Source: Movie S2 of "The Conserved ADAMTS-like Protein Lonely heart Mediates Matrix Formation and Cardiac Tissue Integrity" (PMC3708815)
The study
The authors work on the extracellular matrix of the Drosophila heart. They examine fly mutants of two genes, lonely heart (loh, encoding an ADAMTS-like protein) and pericardin (prc, encoding a collagen), and test what these genes do in the structure and function of the heart.

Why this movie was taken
It is one of three recordings of larval heart beat (wild type, loh mutant, prc mutant). This one is a semi-dissected third-instar larva carrying the Minos insertion allele loh MB05750 over the deficiency Df(2L)Exel7048, which removes the loh region. Single grey-scale panel, apparently transmitted light; no fluorescent marker is described for the movie. Anterior is to the left. Animals were equilibrated for 20 min, then filmed on an upright microscope with a 10x air objective at 80 frames per second. Playback speed is not stated, and about half of the file's frames are repeats, so real duration is unsure. No clock, labels or scale bar.

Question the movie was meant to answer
What does the beating pattern of the heart look like in a larva with this loh genotype?

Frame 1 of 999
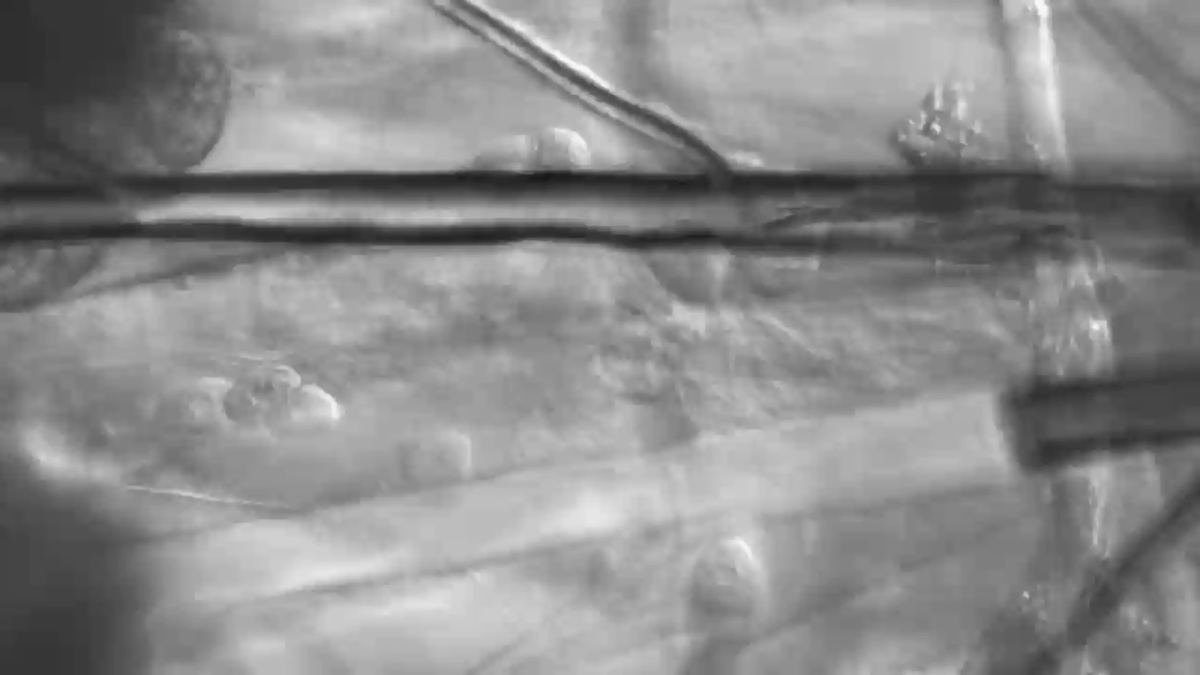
The larval heart is a contractile tube along the dorsal midline, built from paired cardiomyocytes whose striated muscle squeezes hemolymph forward, toward the head. In wild-type larvae, hemolymph enters the posterior heart chamber through ostia, and a myogenic wave of contraction drives it into the aorta. Alary muscles and a collagen-rich matrix containing Pericardin suspend the tube, couple it to the flanking pericardial nephrocytes and help it reopen after each squeeze. Loh is a secreted ADAMTS-like protein without a protease domain, so it probably helps organize this matrix. The recording asks whether a heart with disrupted loh still beats, and whether it still opens and closes fully.

In this frame the most conspicuous tube is probably not the heart but a dorsal tracheal trunk, whose trapped air refracts light into dark walls and which gives off a side branch. The opposite trunk seems partly flooded, since its dark walls stop abruptly and continue as a pale tube. The heart should lie between them, probably within the faint, fibrous tissue there, and the rounded cells nearby may be nephrocytes. I cannot trace both heart walls, and one still cannot distinguish systole from diastole, or show whether the heart is beating or detached from its supports.

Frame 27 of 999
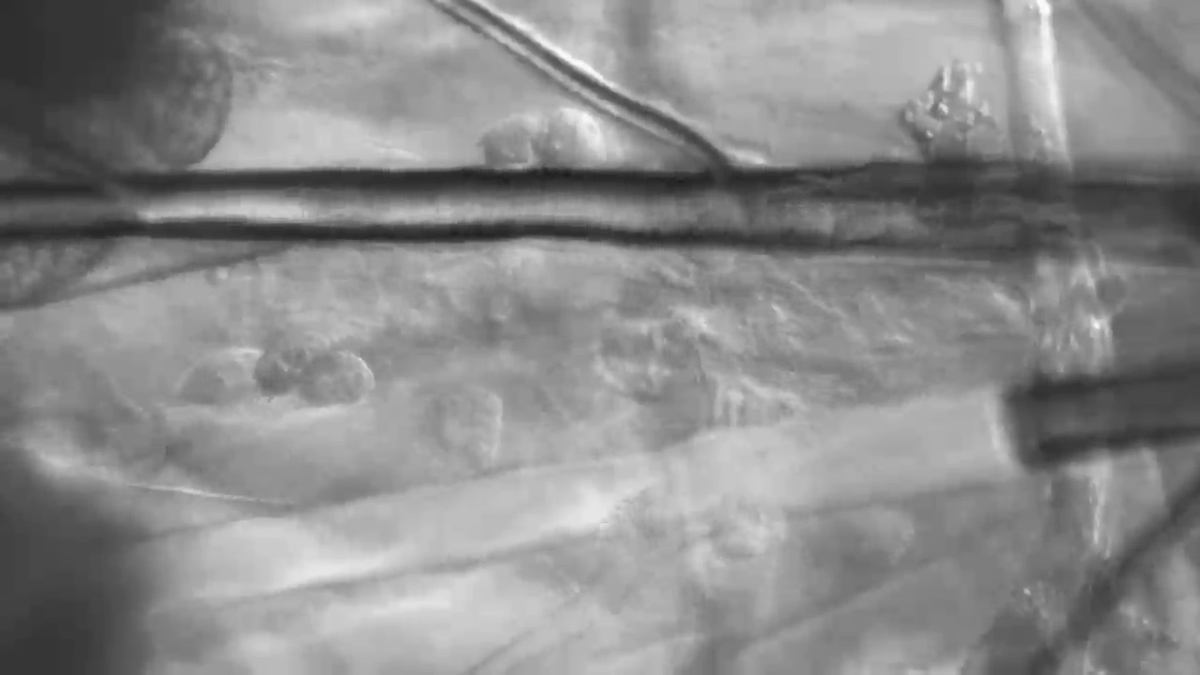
The heart has most likely just beaten once. The tissue between the tracheal trunks jerks abruptly at frames 11 to 13, when the cluster of rounded cells, probably pericardial nephrocytes, loses its recognisable outline and the pair beside the intact trunk almost disappears. The cluster is already returning at frame 15, and by 17 both groups are back near their earlier positions, so the whole pull lasts only about six frames. The trunks barely move, so a contraction of the heart or its attachments explains this better than a body-wall twitch. A quick pull and recoil fits shortening cardiomyocytes tugging on the nephrocytes, with elastic matrix and alary muscles restoring the tissue, and it suggests that some mechanical coupling persists in this loh genotype.

Before and after the jerk the cluster creeps slowly posteriorly, and it recoils to a rest position somewhat nearer the intact trunk, where its cells show different outlines, partly because their depth relative to focus has changed. The creep may be slow relaxation or refilling, or passive drift. I still cannot trace both heart walls, so the completeness of opening and the beat rhythm remain unknown.

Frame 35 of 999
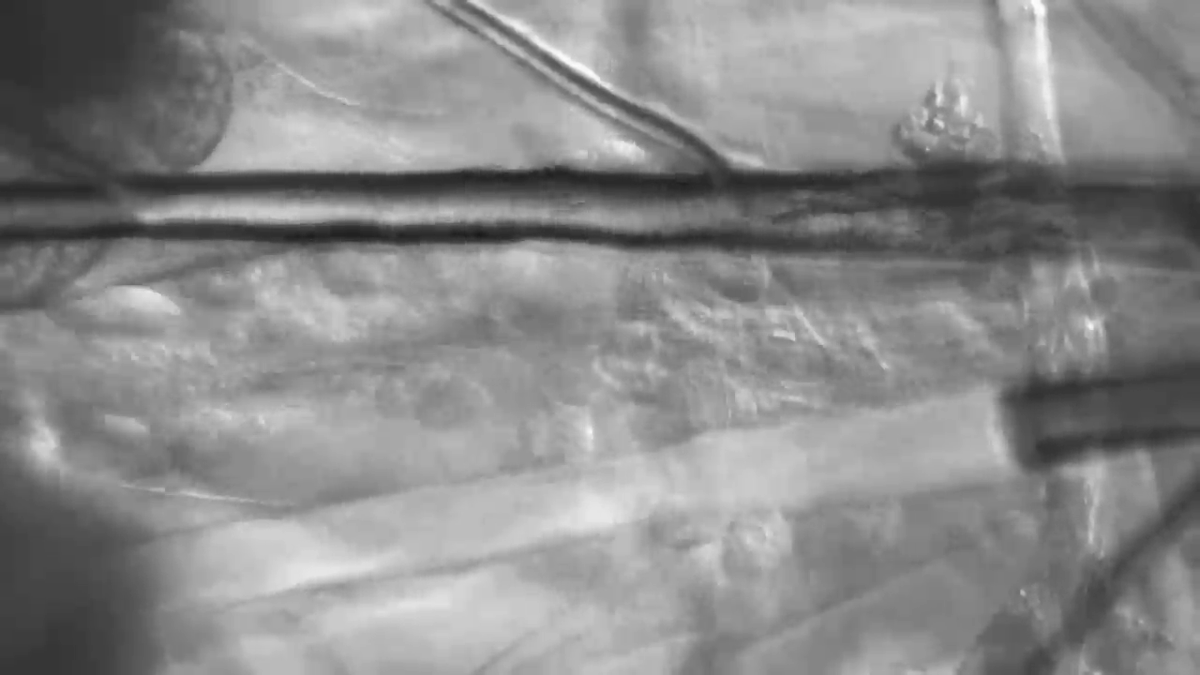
The heart has probably contracted a second time, so the jerk at frames 11 to 13 now looks like one beat in a series. The tissue between the tracheal trunks is quiet through frame 31, then by frame 33 the single rounded cell beside the partly flooded trunk is carried posteriorly by more than its own width. The nephrocyte-like cluster blurs and reappears faintly farther back, while the pair beside the intact trunk nearly disappears. Two lens-shaped bodies, probably nephrocytes, come into view anteriorly by frame 35, so the tissue seems to be dragged lengthwise.

The trunks hardly shift, which again favours the heart or its attachments over body-wall muscle. Shortening cardiomyocytes probably pull the nephrocytes through the matrix, whose fibrous strands stand out more sharply, perhaps under tension. The displacement persists to frame 35, and recoil is not yet visible. About 22 frames separate the two onsets, but two beats cannot establish a rhythm, and lumen closure remains untraceable.

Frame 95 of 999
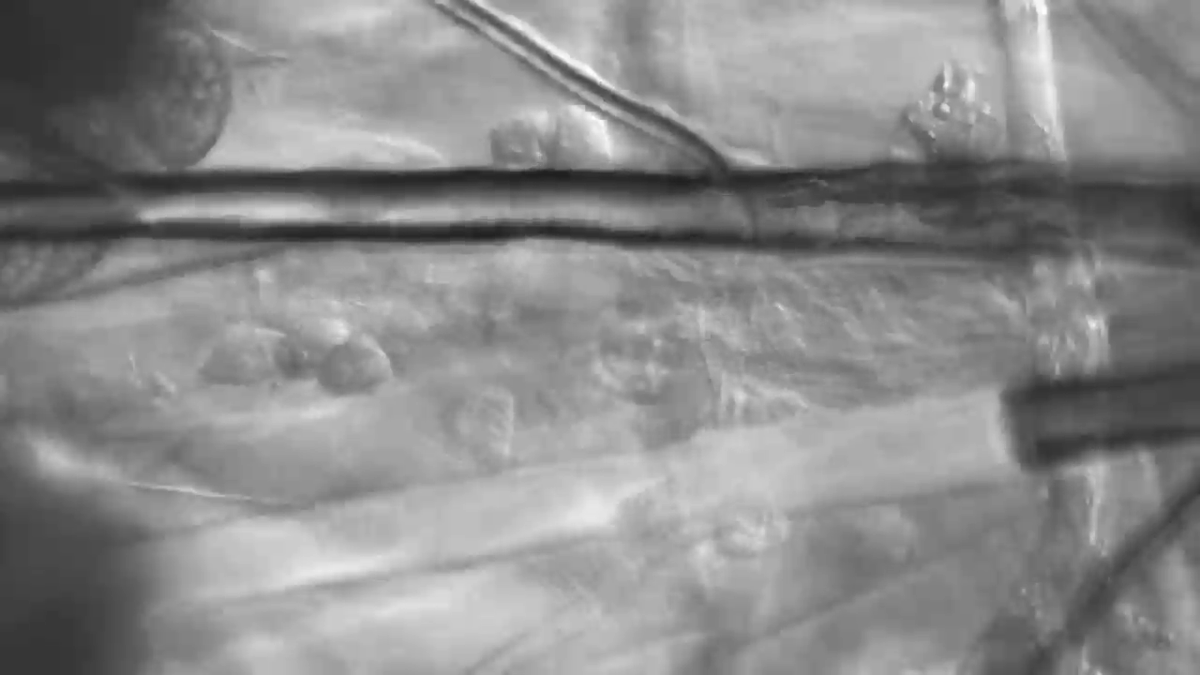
The heart recovers from its second pull and contracts twice more, so its beating looks repetitive rather than like isolated twitches. By frame 45 the nephrocyte-like cluster between the tracheal trunks is sharp again and the two lens-shaped bodies are gone, showing that the displacement was reversible. At frames 55 to 59 the cluster fades, a lens-shaped body returns anteriorly and the pair beside the intact trunk sinks almost out of view. Both groups are back by frame 65. At frames 77 to 81 the whole tissue is pulled again and the cluster is lost, then it recoils by 83 to 89. The trunks stay almost fixed throughout.

Between beats the cluster creeps posteriorly by a quarter to half of a cell's width, and its rest position after the fourth beat lies nearer the intact trunk. That slow movement could be refilling, relaxation or passive drift of the dissected tissue.

The four pulls so far follow one another at about 20 to 24 frames, which begins to look like a rhythm. The repeated return suggests that elastic attachments still restore the tissue. Lumen opening and closing still cannot be judged, because the heart walls are not traceable.

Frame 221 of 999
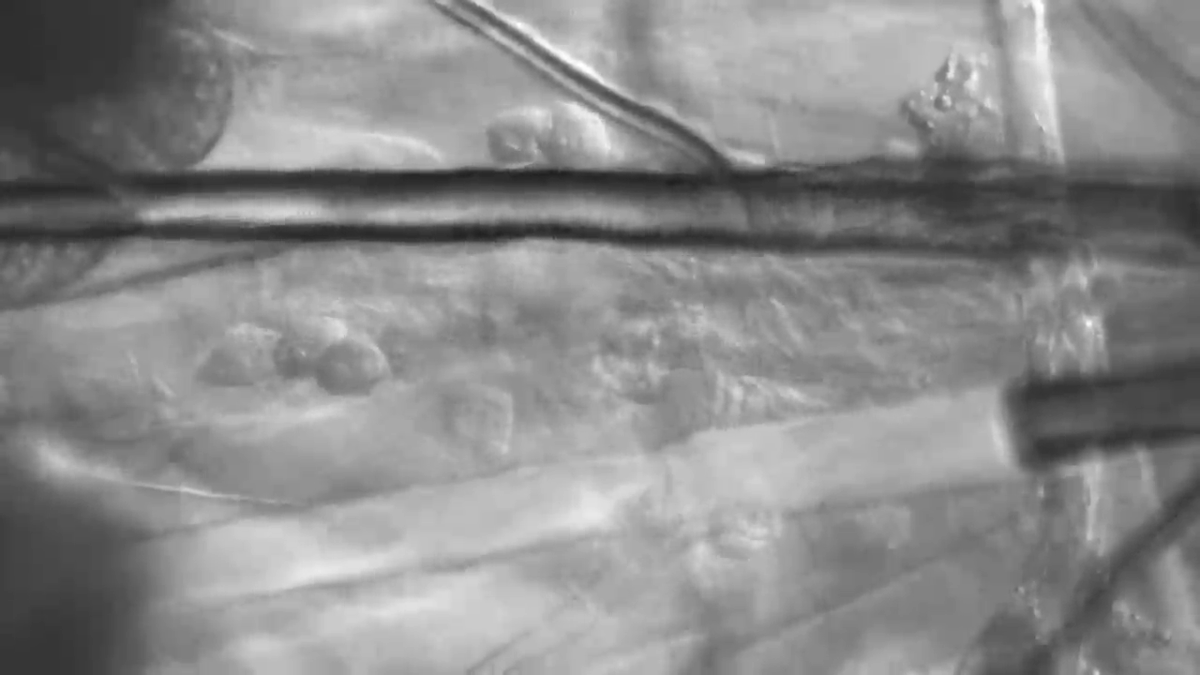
The heart beats steadily, five times in this interval, and the tissue between the tracheal trunks returns almost to its starting position after each. Pulls centre on frames 105, 129, 157, 181 and 203, spaced 22 to 28 frames apart. Each time the nephrocyte-like cluster and the pair beside the intact trunk lose their outlines, the single cell beside the partly flooded trunk is carried posteriorly by more than its own width, and rounded bodies appear anteriorly. Between them, as at frames 137, 169 and 221, the cluster is sharp again.

Each displacement lasts only about four to six frames, so the tissue spends most of the cycle at rest. Within each rest the cluster first lies slightly anterior and then creeps posteriorly by less than half a cell's width, which could be slow refilling or viscous settling of the matrix after recoil.

The reproducible recoil suggests that elastic coupling persists in this loh genotype. It does not show that the lumen opens or closes fully.

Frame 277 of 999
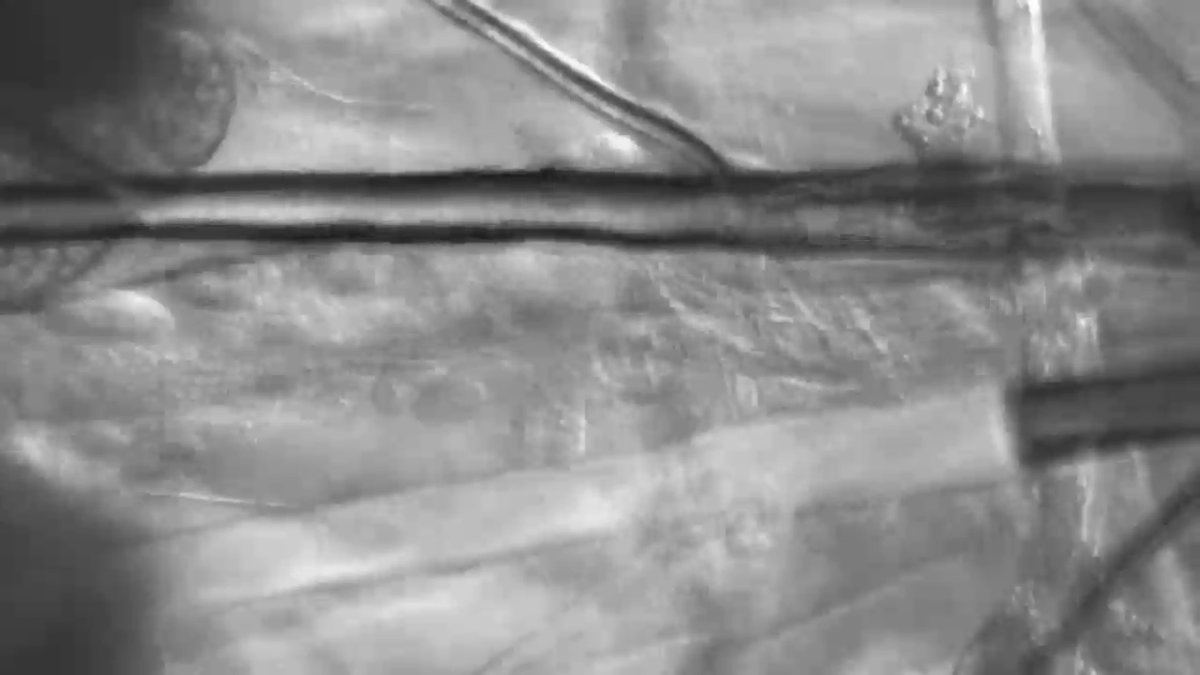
The heart completes two brief contractions and is in a third at frame 277. At frames 227 to 229 the nephrocyte-like cluster fades and the single cell beside the partly flooded trunk is pulled posteriorly, yet both are returning by 231 and at rest by 239. The same happens at 251 to 255, with recoil by 257 to 259. At frames 275 to 277 the tissue is dragged posteriorly again, by more than a cell's width, with a lens-shaped body drawn into view anteriorly, while the tracheal trunks hardly move.

The three pulls are about 24 frames apart, like those before, so the rhythm is steady here. The cluster comes to rest more anteriorly after the second beat than after the first, but within each rest it creeps slightly posteriorly. The change of rest position therefore happens mostly around the beat rather than by slow diastolic creep, perhaps because each recoil settles the loosely held cells differently.

Coupling and elastic recoil persist, but the heart walls, and so lumen opening, remain untraceable.

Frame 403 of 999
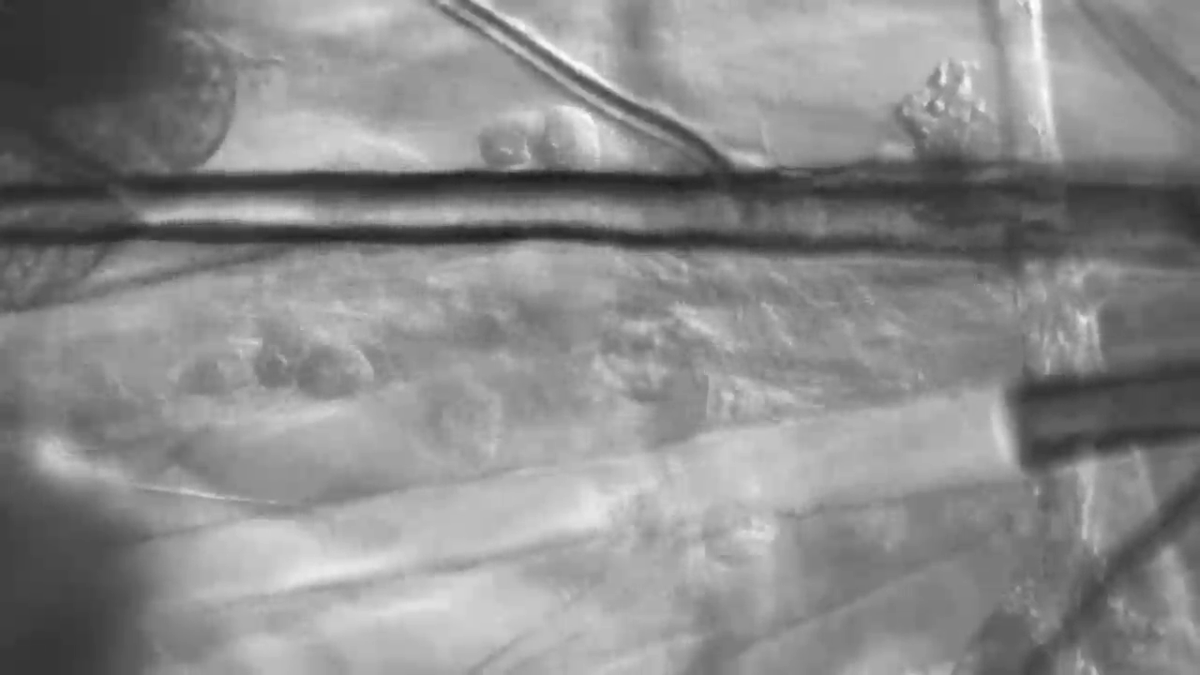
The heart keeps beating without a pause. After recoiling from the pull at frame 277 it contracts around frames 301, 321, 345, 369 and 395, about 20 to 26 frames apart, and is relaxed again by 403. In each beat the nephrocyte-like cluster between the tracheal trunks loses its outline, the single cell beside the partly flooded trunk is pulled posteriorly, and the tissue has recoiled about six frames later. The tracheal trunks stay almost still.

The pulls do not look identical. Around 301 a lens-shaped body appears anteriorly and the cell beyond the flooded trunk changes little, whereas around 321 to 323 that cell fades and darker rounded bodies appear nearer the midline. These differences follow where the cluster was resting beforehand, so they may reflect the depth at which the cells start rather than the strength of the beat.

After most beats the cluster creeps posteriorly during rest by up to half a cell's width. Comparable resting positions support persistent elastic recoil in this loh genotype, but lumen opening remains untraceable.

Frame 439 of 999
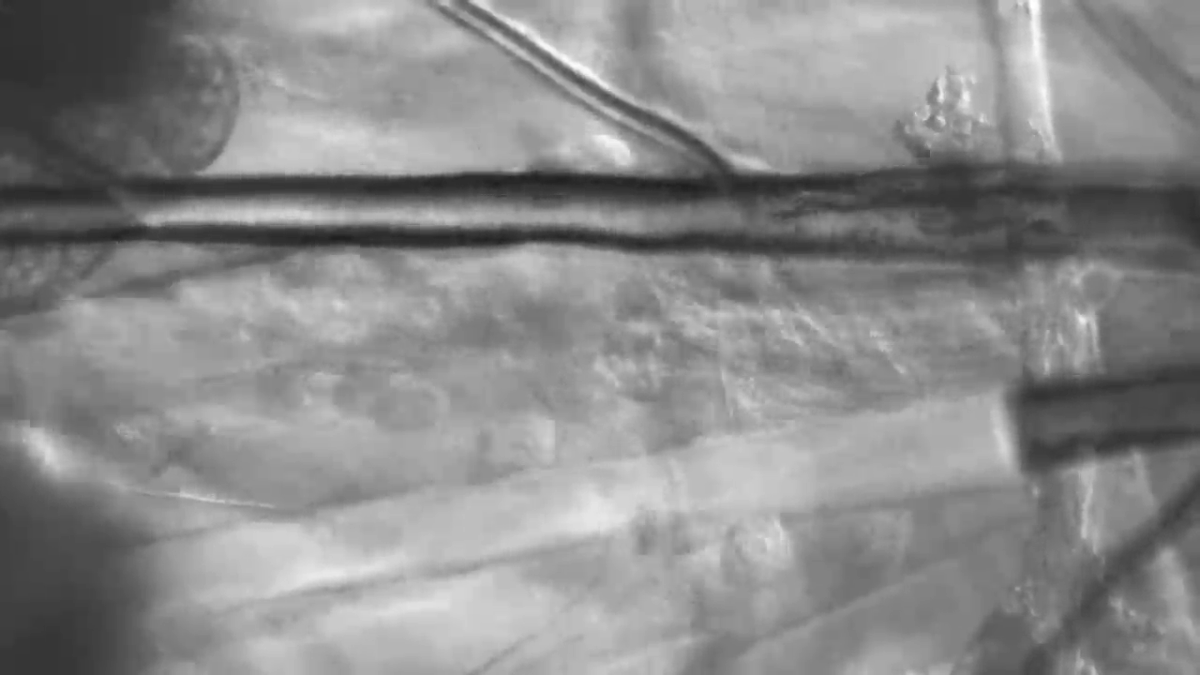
The heart beats twice in this interval, the second pull beginning at frame 439. The nephrocyte-like cluster stays sharp through frame 415, is lost at 417 to 419, reappears displaced at 421, has recoiled by 427 and is pulled again at 439. The single cell beside the partly flooded trunk follows both times, while the trunks barely move. The onsets lie about 22 frames apart, in step with the beats before.

The paired cells beside the intact trunk fade far more at 439, and the rounded cell beyond the flooded trunk stays sharp at 439 but fades at 419. Before 417 the cluster rests farther posterior and nearer the intact trunk; by 437 it has moved anteriorly and away from it. The same contraction may therefore bring different cells into and out of focus according to where they start.

The cluster creeps slightly posteriorly between 403 and 413, then recoils from the beat to a more anterior position with its cells differently outlined. The beat itself, rather than slow diastolic creep, seems to reset the resting place. Elastic recoil persists in this loh genotype; lumen opening remains untraceable.

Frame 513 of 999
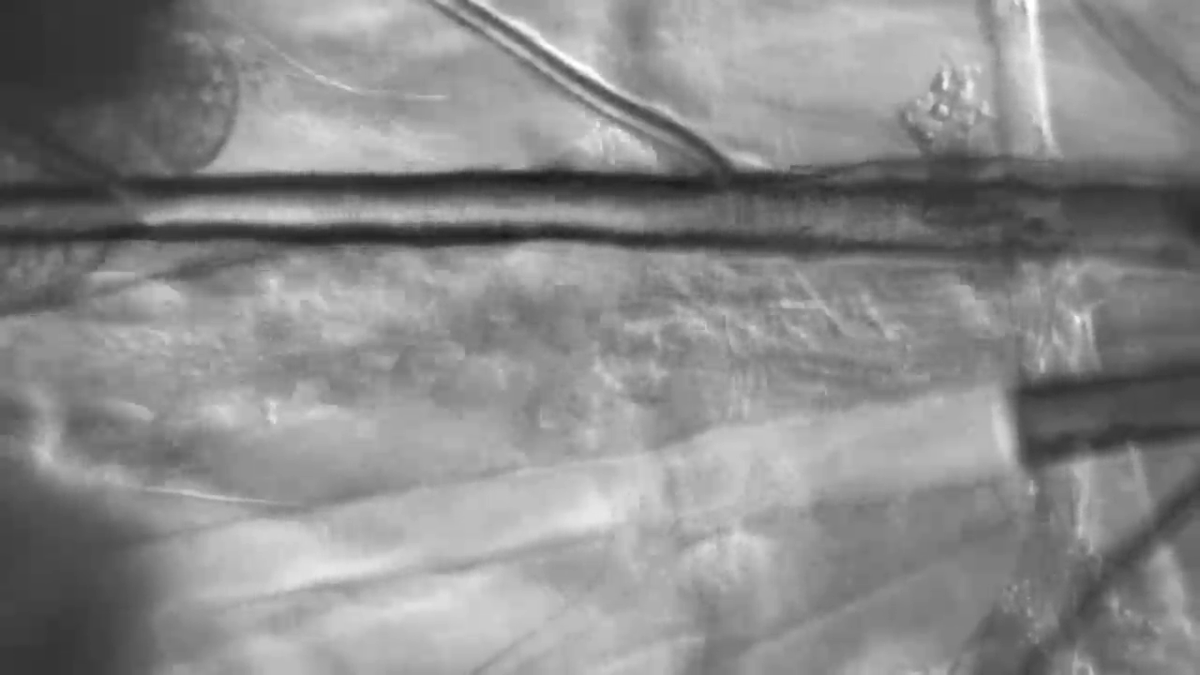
The heart keeps beating regularly, finishing the contraction of frame 439 and then beating around frames 465, 487 and 513. The nephrocyte-like cluster is sharp at frames 451, 475 and 501 and lost in each pull. The single cell between the trunks is pulled posteriorly by more than its own width each time, then returns. These pulls lie 22 to 26 frames apart, with no extra beats between them, so the rhythm established earlier continues with only small variation.

The pull also reaches sideways and in depth. A thin strand outside the intact trunk sharpens with these pulls, and at 513 the rounded cell beyond the flooded trunk blurs and shifts slightly anteriorly. Alary muscles or matrix strands could transmit such force, but I cannot identify the strand.

The near-matching relaxed positions show that recoil is repeatable in this loh genotype. They do not show normal suspension or full lumen opening, because the heart walls remain untraceable.

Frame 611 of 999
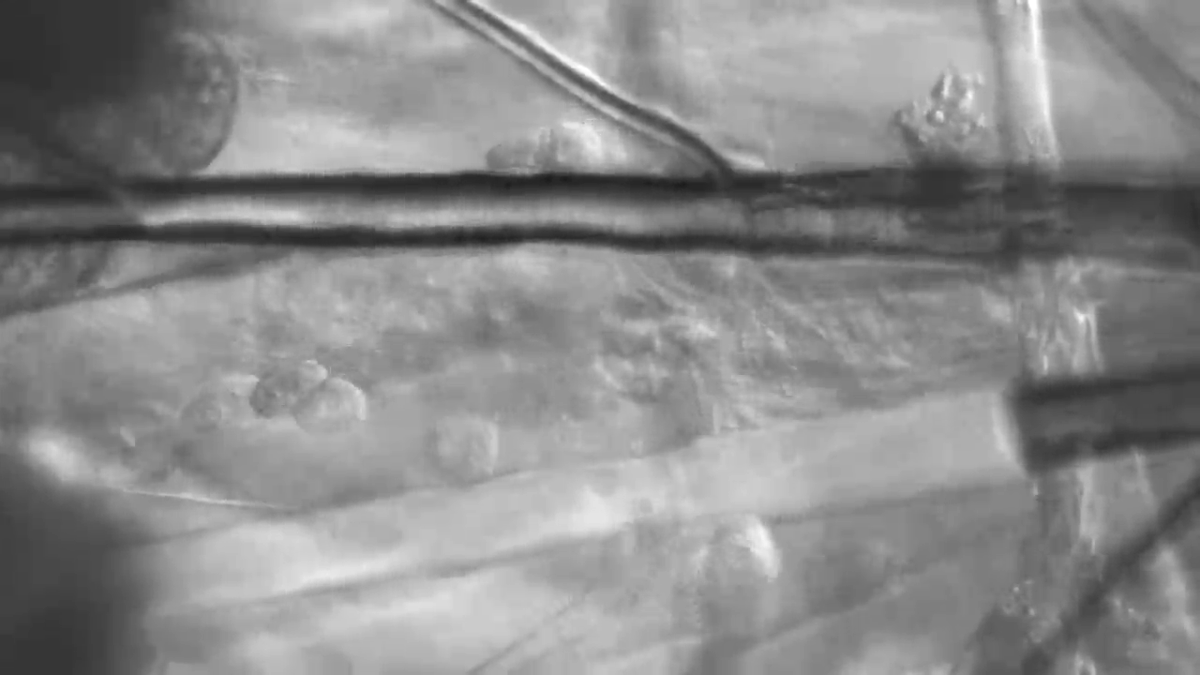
The heart beats three more times, around frames 541, 567 and 593, after recoiling from the pull at 513. The pulls are 26 to 28 frames apart, so the rhythm stays regular and is perhaps a little slower than the 20 to 26 frames of earlier beats. In each, the nephrocyte-like cluster is lost for about four to six frames and the single cell between the trunks is carried posteriorly by more than its own width; by 529, 561, 577 and 611 the cluster is sharp again.

The cluster comes to rest farther posterior after the 567 beat than after the one before, then eases anteriorly. After the 593 beat it again eases anteriorly and away from the intact trunk, by nearly half a cell's width. Such slow shifts during rest run the opposite way to those early in the recording and could reflect filling, tension building elsewhere or passive drift.

The pair beside the intact trunk and the rounded cell beyond the flooded trunk also fade in the 593 pull and return by 611, while the trunks hardly move. Such near-synchronous movement on both sides suggests one central source, the heart, acting through attachments that still transmit force in this loh genotype. Lumen opening remains untraceable.

